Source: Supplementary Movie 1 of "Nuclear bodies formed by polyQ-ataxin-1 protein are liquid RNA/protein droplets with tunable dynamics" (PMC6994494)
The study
The authors express GFP-tagged ataxin-1 with an expanded polyglutamine tract (85Q), the form of the protein linked to spinocerebellar ataxia 1, in cultured mouse neuroblastoma cells (Neuro-2a). They use live imaging, photobleaching and fluorescence fluctuation analysis to examine the physical properties of the nuclear bodies that the protein forms.

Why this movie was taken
It is part of the basic description of the nuclear bodies in live cells. Cells were imaged 24 h after transfection, at 37 °C and 5% CO2, on a confocal microscope; no drug or stress treatment is mentioned for this movie. Green is GFP-ataxin-1[85Q]; the bright green bodies are the nuclear bodies. There is a single panel, with no other marker and no label for the nuclear or cell outline. 60 frames, 5 s apart, about 5 min in all; played at 0.2 s per frame. No scale bar or clock is visible in the frames supplied, and the scale is not stated. The paper does not say whether any area was photobleached in this recording.

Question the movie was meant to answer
How do the ataxin-1 nuclear bodies behave over several minutes in a living cell, in position, shape, size and number?

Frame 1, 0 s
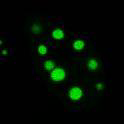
This Neuro-2a cell has gathered much of its GFP-ataxin-1[85Q] into nuclear bodies, leaving only a very faint signal in the nucleoplasm between them. Ataxin-1 is normally a nuclear protein that binds RNA and transcriptional repressors such as Capicua. It self-associates through its AXH domain (PMC3796545), and other work shows that both normal and expanded forms build nuclear bodies that exchange molecules with the nucleoplasm. A long polyQ tract might be expected to make them more solid, yet in COS-7 cells 85Q bodies exchanged protein and fused faster than 2Q bodies (PMC2200796). The movie asks which behaviour dominates: liquid-like bodies should round up, drift, and merge on contact, whereas rigid aggregates should keep their shapes and stay separate.

Nine bodies of unequal size lie in what is probably one nucleus, since the faint nucleoplasmic signal between them forms a single oval. Two small ones lie outside it, probably in a neighbouring cell, although cytoplasmic ataxin-1 bodies also occur in these cells (PMC2200796). Most are nearly round, as expected if surface tension shapes them, but roundness alone does not prove fluidity. The dimmer bodies may be smaller or partly outside the focal plane. The most informative place is the large body with a smaller, dimmer one close against it: they could be about to fuse, held apart, or simply overlapping at different depths. A single frame cannot tell.

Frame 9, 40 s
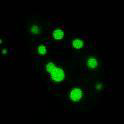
The large nuclear body and its smaller neighbour have begun to merge, the first sign here that GFP-ataxin-1[85Q] can behave as a liquid. For about 30 s the pair stayed side by side with a thin dim gap and no change in the spacing of their centres. By 35 s a bright bridge joins them, and at 40 s it is a broader neck, their centres are closer, and the pair forms a lopsided dumbbell. Once the surfaces touch, surface tension would pull material into the neck to reduce total surface area, so the long wait followed by quick joining suggests that encounter, not flow, was the slow step.

The smaller body also brightens, probably because it moved into the focal plane as it made contact; the last approach may therefore have been partly in depth. Overlap at different depths without contact is now less likely, though only rounding into one body would settle it. The other bodies stay separate and only jiggle, perhaps because surrounding chromatin confines them.

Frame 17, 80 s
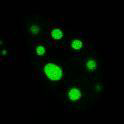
The two touching nuclear bodies have flowed into one, so GFP-ataxin-1[85Q] in these bodies can still rearrange despite its expanded tract. The neck widens until only a shallow waist remains at 55 s. The waist is almost gone by 65 s, and at 80 s the product is a smooth, still slightly elongated oval. Such slowing is expected: surface tension pulls hardest on the sharply curved neck and weakens as the outline evens out. Two bodies overlapping at different depths would not readily give this sequence. Rounding over tens of seconds suggests a viscous liquid, perhaps because polyQ and AXH contacts must break and re-form for material to flow, but without a scale the viscosity cannot be estimated.

The other bodies stay separate and shift slightly in roughly the same direction, so the nucleus itself probably moved. Two bodies on one side dim, more likely by leaving focus than by losing protein to the larger body.

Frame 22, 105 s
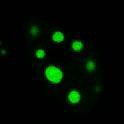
The fused GFP-ataxin-1[85Q] body is still relaxing, but now slowly. Its outline is slightly rounder than at 80 s, yet it remains a visible oval at 105 s with no trace of the former waist. A viscous drop would do this, because the driving force fades as curvature evens out. Chromatin pressing on the body, or a partly elastic interior, could also hold it oval; continued rounding would favour simple viscous flow, whereas a lasting oval would favour the others.

No other bodies meet or split. Most shift the same way while keeping roughly the same arrangement, and the small pair off to the side does not follow, which supports its lying outside this nucleus, probably in another cell, and the drift being movement of this nucleus. The shifts are unequal, so the nucleus may also be deforming slightly. Two peripheral bodies dim and their edges blur, as expected if they tilt out of focus rather than dissolve.

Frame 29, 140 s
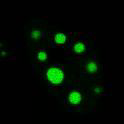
The fused GFP-ataxin-1[85Q] body has rounded further. Only a slight elongation remains at 140 s, and its outline wavers a little between frames, so the last part of the relaxation is not smooth. Continued rounding favours a slow viscous drop over a set, solid one. A weakly elastic interior or pressure from chromatin could still account for the remaining oval.

The nucleus shifts one way until about 120 s, then back and beyond its start, carrying its bodies together while the neighbouring cell's pair does not follow this reversal. The bodies at one end swing sideways more than those at the other, but not in the pattern of a simple turn in the plane, so the nucleus is probably deforming or tilting slightly as well as moving.

The two bodies on the side that had dimmed now brighten and sharpen, which supports the focus explanation and argues against dissolution. No body meets another or splits; well-separated bodies apparently have little chance of contact.

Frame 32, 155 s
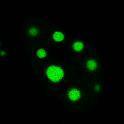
The nucleus slips back again, carrying its GFP-ataxin-1[85Q] bodies with it. Between 140 and 155 s all of them undo most of the displacement made between 120 and 140 s, while the visible body in the neighbouring cell barely moves. The nucleus is therefore rocking to and fro rather than migrating steadily. The shifts are still unequal. The bodies at one end also swing sideways, and some spacings widen slightly while the gap between the fused body and the large body nearest it narrows a little. A rigid turn alone would not change spacings, so the nucleus is probably also deforming or tilting, perhaps from cytoskeletal forces acting on its envelope.

The fused body is almost round at 150 s but slightly lopsided again at 155 s, a change no larger than its recent flicker. Most of the relaxation therefore seems over, and what remains cannot separate slow flow from chromatin pressure or weak elasticity. The small body beside it looks slightly larger, more likely through a change in focal depth than growth. No bodies touch, merge or split, so the number stays the same.

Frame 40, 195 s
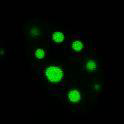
The fused GFP-ataxin-1[85Q] body has settled into a nearly round shape. Its small departures from round at 195 s are no larger than the flicker between frames, and its size shows no clear trend. Its elongation has decayed with a time constant of about 40 s, so merging and rounding took a little under two minutes from the first bridge, as a viscous drop could. This is close to the median of about 125 s reported for 85Q bodies fusing in COS-7 cells (PMC2200796). This shape record cannot test for a weakly elastic interior or measure exchange with the nucleoplasm.

The nucleus steps forward once more until about 170 s, slips back by 180 s, then edges slightly forward. The peripheral body that had dimmed and recovered earlier fades and blurs again while shifting toward the centre, and the small body nearest it shifts outward. These unequal shifts suggest local deformation or tilt, though independent jostling within chromatin is possible. Loss of focus explains the fading better than dissolution, since the blur grows as the signal falls. The neighbouring cell's body also fades, so its focus may have changed too.

No bodies touch, merge or split, and the earlier narrowing beside the fused body does not continue. Encounter remains the limiting step.

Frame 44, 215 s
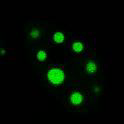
The fused GFP-ataxin-1[85Q] body holds its nearly round shape and size through 215 s, with outline changes no larger than the recent flicker. It has therefore stayed close to the shape expected of a relaxed drop, even as the nucleus around it moves.

The nucleus barely shifts until about 205 s, then carries its bodies together in one direction over the last 10 s. Bodies on the fused body's side also move inward while those opposite hardly do, so the group becomes slightly narrower and longer. Simple drift or in-plane rotation would not change these spacings; mild nuclear deformation or tilt probably does.

The faded peripheral body brightens and sharpens again, which further argues against dissolution, while the small body on the opposite side dims. Tilt could produce this pairing, but so could a focus shift if the two lie at different depths. No bodies touch, merge or split.

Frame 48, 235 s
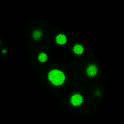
The nucleus is now turning in its plane as well as drifting. The GFP-ataxin-1[85Q] bodies on the side away from the neighbouring cell travel farthest toward the end opposite the faded peripheral body, while those at that body's end swing sideways most. Most spacings hardly change, so a clockwise turn of about two degrees explains much of the motion better than bodies moving independently. Two bodies at that end draw slightly closer, so some deformation or local movement remains possible. The whole group steps fastest by 220 s and then turns more slowly, perhaps driven by cytoskeletal forces on the envelope.

The fused body changes outline only within its usual flicker, so carrying it along does not lastingly distort it. On the far side, the small body stays faint and its larger neighbour broadens and softens without dimming, as a change in focal depth could produce. The neighbouring cell's bodies shift sideways into the field, and the second one faintly reappears at the field edge, so it had left the field rather than dissolved. No bodies touch, merge or split.

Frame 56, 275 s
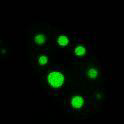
The nucleus carries its GFP-ataxin-1[85Q] bodies in another step, but first one body moves largely alone. Until about 260 s most bodies stay nearly still, while the peripheral body at the end of the group shifts inward, dimming at 240 s and then brightening and broadening. That points to local movement in depth as well as in plane, from a dent or tilt of the envelope there or from shifting chromatin. From 260 to 275 s the whole group then moves toward the end opposite that body, whereas the neighbouring cell's body does not follow. The earlier turn is not clearly continuing.

Across the nucleus, the larger far-side body dims late on without a clear change in size, more likely through focus than loss of protein. The neighbouring cell's body fades too, so a small focus shift may contribute. General bleaching is unlikely, because the sharply focused bodies keep their brightness, though loss of protein from the fading ones cannot be excluded.

The fused body stays nearly round, within its usual flicker. No bodies touch, merge or split, so nuclear motion alone does not readily bring them together.

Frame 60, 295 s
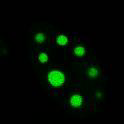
The nucleus jostles its GFP-ataxin-1[85Q] bodies once more without bringing any together. The group edges on slightly to 280 s, then slips back between 280 and 290 s, undoing much of its preceding step, and nearly stops. The small body beside the fused one moves back farthest, widening the gap between them, while the body on its other side draws slightly closer. Such unequal shifts fit mild deformation or tilt better than drift or turning alone, though local chromatin movement could contribute.

The peripheral body at the end of the group dims and narrows a little, while the faint far-side body brightens by 285 s and then fades again, as focus changes would produce. The neighbouring cell's body nearly disappears, spreading into a broad haze as it fades, which fits loss of focus better than bleaching.

The fused body stays nearly round. Its cross-section is now about a tenth smaller than just after merging, with no loss of brightness, as rounding and a small change in focal depth could produce. Over five minutes, one merger followed by lasting rounding supports viscous, liquid-like behaviour in that body at least; the others' roundness is compatible but does not prove it. Their number otherwise holds, since separated bodies rarely meet.

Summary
GFP-ataxin-1[85Q] concentrates in nuclear bodies, probably through AXH-domain and polyQ contacts known from other work, leaving little signal in the surrounding nucleoplasm. At 0 s, nine bodies lie in what is probably one nucleus, and two more outside it, probably in a neighbouring cell. One large body and its smaller neighbour sit side by side for about 30 s. A bridge joins them by 35 s, the neck widens through 55 s, and the waist is almost gone by 65 s. The product is an oval at 80–105 s and nearly round by about 140–150 s, and it stays so to 295 s. Its elongation decays with a time constant of about 40 s. Surface tension acting on a viscous, rearranging interior explains this sequence well, and the duration fits the 80–340 s (median 125 s) reported for 85Q bodies in COS-7 cells, which fused faster than 2Q bodies (PMC2200796). Meanwhile the nucleus rocks to and fro: back by 120 s, forward to 140 s, back by 155 s. It then drifts forward with a turn of about three degrees between 205 and 240 s, steps on after 260 s and slips back at 280–290 s, carrying its bodies with small, unequal changes in spacing. Bodies that dim often brighten again, and the sharply focused ones keep their brightness, so focus changes explain most of the fading better than dissolution or bleaching.

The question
The movie answers the question partly. Position: the bodies move mostly with the nucleus, by about half the fused body's diameter in all, and keep roughly the same arrangement (0, 105, 235 and 295 s). Shape: most stay nearly round, and the merged pair goes from dumbbell (40 s) to oval (105 s) to nearly round (150–295 s). Number: one merger takes nine bodies to eight, and no splitting is seen. Size: the merger makes a larger body, whose cross-section then falls by about a tenth without dimming, probably through rounding and focus; most well-focused others show no clear trend. Size changes in the dim bodies cannot be separated from focus. The merger is clear evidence of liquid-like behaviour in that pair, but a single event cannot show that every body is fluid, and without a scale it gives no viscosity.

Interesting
1. The pair waits about 30 s across a thin gap, at constant spacing, before joining. Chromatin or a surface layer may hold the bodies apart, or they may not have been touching in depth; the smaller body's brightening at contact hints at the latter. I am unsure. Fast three-dimensional imaging with labelled chromatin, or pushing bodies together with optical tweezers, would test this.

2. Unequal bodies coexist for five minutes without the smaller well-focused ones visibly shrinking. Exchange that favours larger bodies may be slow, or opposed by chromatin elasticity or interface properties; in simulations of nucleoli, the chromatin network slows coarsening and coalescence (PMC8613291). I am fairly sure of the observation within this time, but not of the cause. Hours of volume imaging, comparing 85Q with shorter tracts, would help.

3. The nucleus moves in steps and reversals, with some turning and unequal shifts, yet no merger accompanies its later movements. Cytoskeletal forces may move and mildly deform it while chromatin keeps the bodies apart. I am fairly sure the nucleus moves, because the bodies outside it do not follow its main steps, but unsure of the forces. Envelope and chromatin markers, with actin, microtubule or motor inhibitors, would test this.

